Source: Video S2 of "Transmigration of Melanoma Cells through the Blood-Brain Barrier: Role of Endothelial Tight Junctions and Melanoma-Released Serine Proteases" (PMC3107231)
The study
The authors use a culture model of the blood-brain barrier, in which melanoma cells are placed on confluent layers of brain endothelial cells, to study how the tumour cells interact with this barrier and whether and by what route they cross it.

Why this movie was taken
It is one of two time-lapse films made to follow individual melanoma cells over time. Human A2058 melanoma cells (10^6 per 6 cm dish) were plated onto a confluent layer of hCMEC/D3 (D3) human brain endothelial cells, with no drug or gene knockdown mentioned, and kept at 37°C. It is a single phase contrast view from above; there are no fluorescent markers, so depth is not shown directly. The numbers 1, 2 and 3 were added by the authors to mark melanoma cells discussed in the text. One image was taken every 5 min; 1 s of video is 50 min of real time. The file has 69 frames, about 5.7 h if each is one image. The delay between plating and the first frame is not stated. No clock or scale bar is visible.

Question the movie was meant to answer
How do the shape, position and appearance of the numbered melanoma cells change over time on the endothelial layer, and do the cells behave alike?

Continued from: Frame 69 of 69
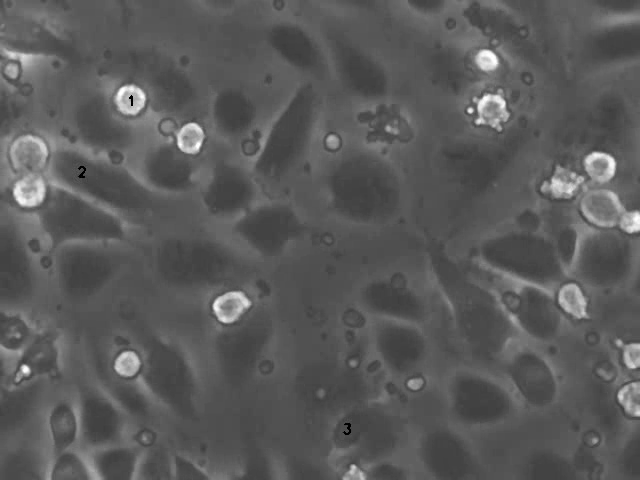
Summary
This culture models the brain's capillary barrier: flat, joined endothelial cells form the sheet, and melanoma cells must attach and spread before they can enter it. Numbered cells 1, 2 and 3 start spherical, with weak, reversible adhesion. Cell 2 spreads from about 2 h: it loses its refractility through a ragged, beaded stage and is a mostly smooth, phase-dark spindle by 2 h 35 min. It then crawls about two cell diameters by 3 h 20 min, elongates again and finally cannot be separated from a neighbour. Cell 3 wanders, grows a beaded skirt by 3 h 20 min, flattens by 3 h 35 min and moves on as a dark cell that stays traceable to the end. Cell 1 stays spherical and makes abrupt moves near 2 h, 3 h and 4 h. Actin-driven spreading probably overcame cortical tension in cells 2 and 3, but not in cell 1. Meanwhile, dark cells in the layer, of uncertain identity, repeatedly contract and relax, and no clear gap opens beside a numbered cell.

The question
The cells do not behave alike. Cells 2 and 3 change from bright spheres to flat, dark, still motile cells resembling the layer, about 75 minutes apart, while cell 1 remains bright, round and loosely attached. The movie answers the question about shape, lateral position and appearance clearly: frame 1 shows all three round, frames 29–32 show cell 2 spread, frames 41–47 show cell 3 following, and frame 69 shows cell 1 still round. It answers entry into the barrier only partly. Blending into the layer fits intercalation or passage beneath endothelial cytoplasm, but a flattened cell on top could look similar. In other work, electron microscopy showed melanoma cells intercalating between brain endothelial cells and taking the route between them (PMC6433661). That makes intercalation likely here, but this movie does not distinguish a route between cells from one through a cell.

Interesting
First, cells 2 and 3 each pass through a beaded, ragged stage, becoming mostly smooth after about 35 and 50 minutes. Bleb-assisted spreading may be one way to flatten, but probably not the only one: an unnumbered late arrival goes from sphere to smooth lens to dark wedge without obvious beading (frames 47–56), and other cells become spiky without flattening. Confidence is moderate, from few cells. Membrane and F-actin reporters, with ROCK or myosin inhibition, would test it.

Second, some dark cells crumple and re-expand (frames 12–32; near the margin, frames 44–57; another rounds into a pale oval and darkens, frames 52–69), suggesting reversible contraction that could strain junctions. I am fairly confident of the re-expansion in the first case, but not of cell identity or any melanoma effect. Labelled endothelium with VE-cadherin and death reporters, compared with melanoma-free layers, would test both.

Third, cell 1 travels several diameters while spherical (frames 35–38 and 47–49), perhaps because adhesion is too weak to trigger spreading. Rolling seems likely, but confidence is low because medium flow or amoeboid movement could contribute. Tracking inert beads alongside, controlling flow and blocking integrins would separate these.

